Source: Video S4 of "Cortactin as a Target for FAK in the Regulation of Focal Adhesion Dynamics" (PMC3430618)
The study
The authors use FAK-null mouse embryo fibroblasts stably re-expressing GFP-tagged FAK, normal or mutated, and ask how FAK and proteins that bind its proline-rich regions affect focal adhesions (integrin-associated sites of cell attachment to the matrix) and cell movement.

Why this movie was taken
It is one of a set of siRNA movies (scrambled control, p130Cas, cortactin). Here cells with wild-type GFP-FAK were transfected with siRNA against p130Cas, an adaptor protein that binds FAK. Green is GFP-FAK, used as a marker of focal adhesions; a co-transfected fluorescent marker of siRNA uptake (siGLO) is not shown. At 48 h after transfection, cells were plated sparsely on fibronectin-coated glass, serum starved for 12 h, then given growth medium with 50 ng/ml EGF. Single panel, live spinning disc confocal, 60X objective, one image every 2 min for 1 h (30 frames). No clock or scale bar is visible in the frames supplied.

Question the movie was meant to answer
How do GFP-FAK-marked adhesions and the cells behave over time when p130Cas is reduced?

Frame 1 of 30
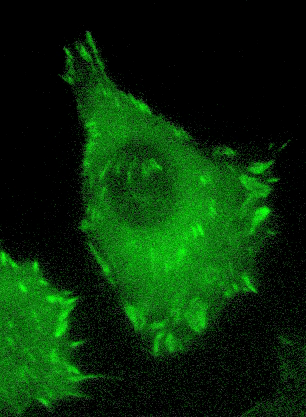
These fibroblasts hold the fibronectin-coated glass through integrins, whose clustered tails recruit talin, paxillin and FAK into focal adhesions that link the matrix to contractile actin bundles. FAK cycles between cytosol and adhesion. In other work, once activated it binds Src, and p130Cas docks on its proline-rich region; phosphorylated Cas then recruits Crk–DOCK180 to activate Rac, which promotes protrusion and adhesion turnover. With Cas reduced and EGF supplied as a motility stimulus, the movie asks whether adhesions still assemble, slide and dissolve, and whether the cell can move. Knockdown in this particular cell cannot be judged here, because siGLO is not shown.

The central cell is well spread and anchored mainly at its corners. GFP-FAK concentrates in broad, elongated plaques at two blunt lobes and in thin streaks at the tip of a narrow extension, the sites where tension probably focuses. Smaller adhesions line the edges and lie under the cell body, including beneath the nucleus, which appears as a dim oval because most of the soluble FAK is cytoplasmic. The large plaques look mature, which would fit slow turnover, but one frame cannot show lifetime or tell which end leads. The neighbouring cell has similar peripheral adhesions and a fine, pointed projection.

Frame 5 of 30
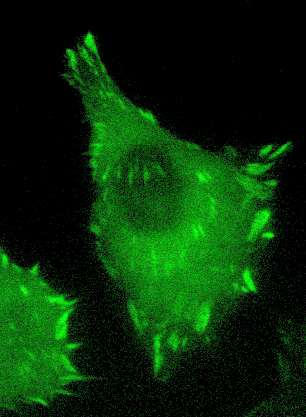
The central cell is remaking its grip, building adhesions at its corners while giving ground along the edges between them. At the lower lobe, faint cytoplasm first pushes past the old margin, then GFP-FAK fills a narrow streak reaching the new tip, while the broad plaques beside it thin. The right lobe gains or strengthens outer adhesions as a broad plaque just behind them fades, and streaks at the tip of the narrow extension thicken. Both edges flanking that extension draw inward, with some edge adhesions sliding and others fading; actomyosin tension is the likely cause. Beneath the nucleus, diffuse patches resolve into short parallel streaks, perhaps aligning with actin bundles, and the nucleus shifts slightly toward the right lobe.

Adhesion assembly and loss therefore continue within about 8 minutes, so my suggestion of slow turnover does not hold for every large plaque, though one at the right lobe persists. Whether Cas loss slows these steps needs the control. The neighbouring cell stays largely in place.

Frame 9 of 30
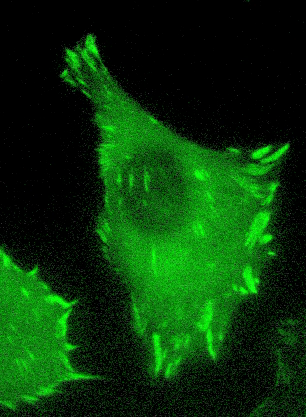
The central cell advances its lower lobe by laying down new adhesions ahead of old ones. A faint GFP-FAK streak appears beyond the broad plaque on the lobe's right side, reaches nearly full length within about 4 minutes, then thickens as the plaque behind narrows. Cytoplasm spreads around it, and a spot at the tip beside the older streak elongates while patches farther back fade. Actin polymerisation probably pushes the margin, with a bundle guiding each adhesion's elongation and myosin tension reinforcing it.

Elsewhere the cell contracts: the left edge draws inward with its adhesions sliding or being replaced, and a plaque on the concave upper edge shrinks away as that edge retracts. The narrow extension's tip stays anchored, as do the right lobe's large plaques, where a small outer adhesion appears. Beneath the nucleus, fewer but clear streaks remain.

Protrusion and selective turnover thus proceed here, perhaps through residual Cas or other Rac activators. The neighbour's margin pulls in slightly between its anchored points.

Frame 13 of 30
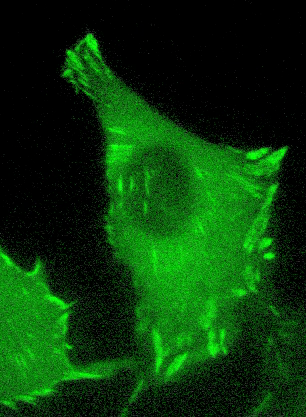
The central cell is now dismantling plaques that had looked stable while laying down grip farther out. At the right lobe, the lower large plaque breaks into faint remnants, mostly in the last few minutes, and the upper one narrows and lengthens into a streak along the margin, while two small outer adhesions strengthen. This revises my view that those plaques stay anchored. At the lower lobe, a faint speck beyond the tip grows within about 4 minutes into a thin, still patchy GFP-FAK line nearly half the nucleus's length. It lies in line with the lobe, so it is probably this cell's own new adhesion along a fine protrusion. Behind it, a spot beside the right-hand streak elongates into a parallel adhesion, the broad plaque fades, and the tip patches consolidate into one thick adhesion. Tension along actin bundles probably drives this maturation.

The left edge keeps retracting, though slowly, and the nucleus shifts slightly rightward. The extension's tip holds, so it may be a trailing anchor.

The neighbour, until now static, spreads a faint sheet along its pointed projection, probably by Rac-driven actin polymerisation, and by the end the sheet reaches the dim margin beside the lower lobe. Dim cells nearby also extend toward the central cell.

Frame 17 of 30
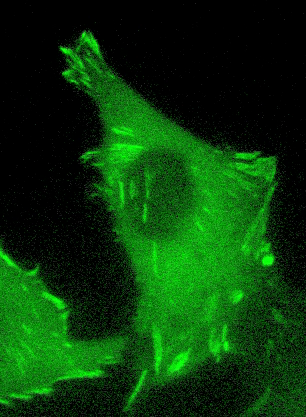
The central cell is shifting its activity: the right lobe gives ground while the left edge beside the nucleus, which had been retracting, starts to protrude. Small spikes emerge there over about 4 minutes and GFP-FAK soon marks them, so integrin adhesions are probably forming on newly contacted fibronectin, perhaps after local Rac or Cdc42 activation.

At the right lobe, the pointed corner pulls in and its broad plaques split into thin streaks. The lower plaque's main remnant disappears, but a small inner piece persists and rounds up. Of the two outer adhesions I called strengthening, the upper fades while the lower becomes a bright, rounded spot, possibly an adhesion compacting as the margin retracts. The lower lobe keeps building ahead of itself: its new foremost line becomes continuous, then thickens and brightens in place and extends back toward the lobe, as the broad plaque behind fades. The extension's tip adhesions splay slightly outward, which weakens my trailing-anchor idea.

The neighbour's tip appears to meet the lobe's dim margin, then draws back over the next 6 minutes or so by about a seventh of the nucleus's length, while its sheet broadens behind and gains small adhesions. That would fit a mild contact-induced recoil, but GFP-FAK cannot prove that the membranes touched.

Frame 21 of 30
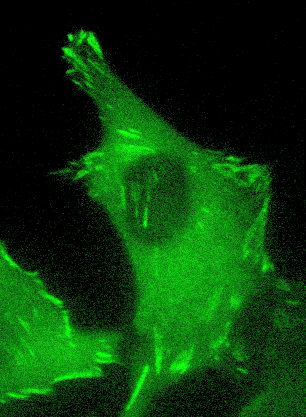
The central cell is committing to the protrusion beside the nucleus as it releases its right lobe. The separate spikes there merge into a pointed lobe, its adhesions lengthen and multiply toward the tip, and a fine spike reaches ahead in the last few minutes. Actin polymerisation probably pushes this margin, with adhesions bearing its traction.

At the right lobe, the corner draws in and its upper adhesions shift toward the nucleus, breaking into a ragged mesh. The rounded outer spot shrinks to a small remnant, mostly after 4 minutes, so compaction probably preceded disassembly. At the lower lobe's right edge the older paired adhesions fade and shrink inward, while faint new ones appear beyond them, the outermost sharpening into a short streak. These are brighter than the adhesions of the dim cell alongside, so they probably belong to the central cell. The lobe's foremost streak thickens and brightens without shifting, and cytoplasm fills in around it, as expected when a new adhesion stabilises a protrusion.

The neighbour's sheet gains thicker adhesions near its tip without extending. Protrusion and retraction are coordinated within one cell, but gains on several sides give no single direction of travel.

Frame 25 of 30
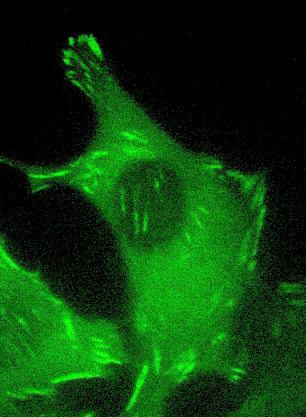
The central cell is now polarising away from its right lobe. The protrusion beside the nucleus lengthens each frame from a spiky lobe into a slender process that leaves the field by the end, with a small fan branching from it. GFP-FAK forms a long streak along the process where the fine spike had been, so a probing extension seems to have become adhesive; bundled actin probably pushes it and new integrin contacts hold it.

At the right lobe, the mesh of adhesions thins, leaving narrow streaks along the edge, and the rounded remnant disappears as the lower corner draws in. At the lower lobe, the foremost streak holds its place; at the right edge the older pair dwindles toward one small spot, while the outer short streak gains a parallel partner. The nucleus drifts slightly toward the new process, reversing its earlier sideways shift, and also a little toward the lower lobe. The cell is therefore turning from the right lobe toward two active sides, with the extension's tip still anchored. New streaks also grow under the body beside the nucleus, so assembly is not confined to the edge.

The neighbour's sheet spreads past an old edge adhesion, leaving it inside.

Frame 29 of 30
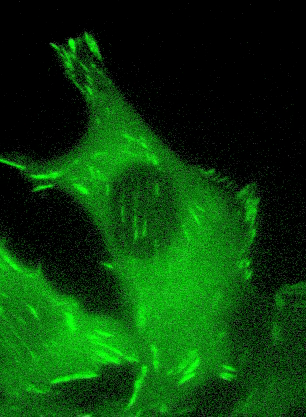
The central cell is shifting its grip toward the new process. Behind the fine probing line, GFP-FAK now fills a thick streak at the field edge, ahead of the older one, and an adhesion at the process base strengthens, so the extension is probably bearing traction. The left edge below it bulges outward and gains a small adhesion-tipped spike in the last frame or so, while the nucleus drifts the same way and slightly toward the lower lobe.

The right lobe draws in steadily. Its long marginal streak shortens, and the upper adhesions slide inward and gather into a dense block while those along the upper edge fragment and fade, suggesting contraction outpaces disassembly there. At the lower lobe's right edge, the last spot of the older pair fades, while the newer outer pair slides inward and thickens, so it is probably under load. The extension's tip stays anchored but sends out a fine, FAK-marked spike.

The neighbour's sheet lengthens its adhesions and advances again to meet the central cell, this time without visible recoil at its tip, although a faint ledge below it pushes out at about 50 min and withdraws within 4 minutes. Remodelling stays active; any effect of Cas loss still needs the control.

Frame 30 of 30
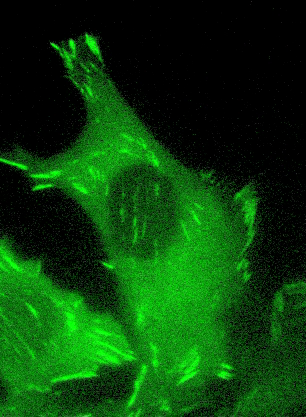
The neighbour's sheet stops advancing where it meets the central cell and reinforces its grip there. The small adhesion at its tip joins the longer streak behind it into one continuous FAK-marked adhesion, probably along a shared actin bundle under tension. The tip has not moved forward and may have drawn back very slightly; one interval, with a possible small focus change, cannot show whether a recoil like the earlier one is starting.

The central cell otherwise continues as before: the right lobe's marginal adhesions creep inward as the fragments along its upper edge fade, the lower lobe's edge pair slides inward a little, and the process, the new left-edge spike and the extension's tip all hold.

Over the hour, this cell formed, slid and dissolved adhesions, and redistributed its grip from the right lobe toward the new process and the streak ahead of its lower lobe. Its body moved little: the nucleus ended about a quarter of its own length nearer the lower lobe. If Cas was depleted here, these steps do not strictly require normal Cas levels; whether they slowed needs measured lifetimes and the scrambled control.

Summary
These fibroblasts grip fibronectin through integrin adhesions that recruit FAK and link to actin. In other work, FAK–Src signalling through p130Cas promotes Rac activity [PMC2553404] and adhesion turnover [PMC2956669]. At the start, the central cell held broad plaques at its right and lower lobes and streaks at the tip of a narrow extension.

By 16 min its lower lobe had advanced with new adhesions ahead of thinning plaques, while the edges between anchors drew inward. At about 22 min a new FAK streak appeared ahead of this lobe; it lengthened within minutes, brightened until about 40 min and then stayed in place. By 32 min the right lobe's plaques had split into streaks, and FAK-marked spikes had appeared beside the nucleus. By 48 min these had become a slender process leaving the field. By 56 min that process carried thick FAK streaks, and the right lobe had drawn in with its adhesions gathered inward. The extension's tip stayed anchored. The nucleus drifted right and back, ending about a quarter of its length nearer the lower lobe. The neighbour's sheet appeared to reach the central cell at about 24–26 min, drew back slightly, then met it again near the end. Actin polymerisation and myosin tension, both unseen, probably drove these changes.

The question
This movie answers the question partly. In cells treated with Cas siRNA, GFP-FAK adhesions still form, lengthen, slide and dissolve within minutes. The lower lobe shows assembly ahead of older plaques (frames 1–9, and again from frame 12), the right lobe shows plaque splitting and loss (9–17) and inward movement (25–30), and the left side shows protrusion becoming adhesive (17–30). The central cell changes shape strongly but translocates little, partly because several ends stay anchored.

In the companion scrambled-siRNA movie, the one cell shown spreads a broad sheet, replaces nearly all its adhesions within 20 min and moves its body by more than a nuclear length. That contrast fits slower migration without Cas, and in other fibroblasts restoring Cas roughly doubles adhesion assembly and disassembly rates [PMC2956669]. But it is one cell against one, only the Cas-siRNA cell is crowded by neighbours, and knockdown in these cells is not shown. Whether turnover slowed needs lifetimes measured across many cells.

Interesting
1. Parallel FAK streaks under the nucleus keep their sideways positions as the nucleus drifts across them, yet slide or extend lengthwise toward the lower lobe, one by over a quarter of the nucleus's length between 20 and 56 min. The lobe's foremost streak does not move, so this is not stage drift. They may slide or treadmill along actin bundles; the motion is clear, the mechanism a guess. Image actin, tensin and zyxin, and photobleach single streaks to separate sliding from end-to-end turnover.

2. Adhesion lifetimes differ within one cell: the lower lobe's foremost streak stays in place from about 26 to 58 min while right-lobe adhesions break up. Local tension or signalling may set lifetime. The difference is clear; the cause is a guess. Combine tracking with traction-force microscopy, Rac biosensors and mild myosin inhibition.

3. The neighbour's tip seems to meet the central cell twice: it draws back by about a seventh of a nucleus's length after the first meeting, but lengthens its adhesions at the second without clear recoil. In neural crest, adhesions near a cell contact disassemble rapidly through Src and FAK [PMC5988567]; here the response looks weak and variable, from one pair of cells. Film more contacts, with and without Cas siRNA, and score edge velocity using a membrane marker to confirm touching.

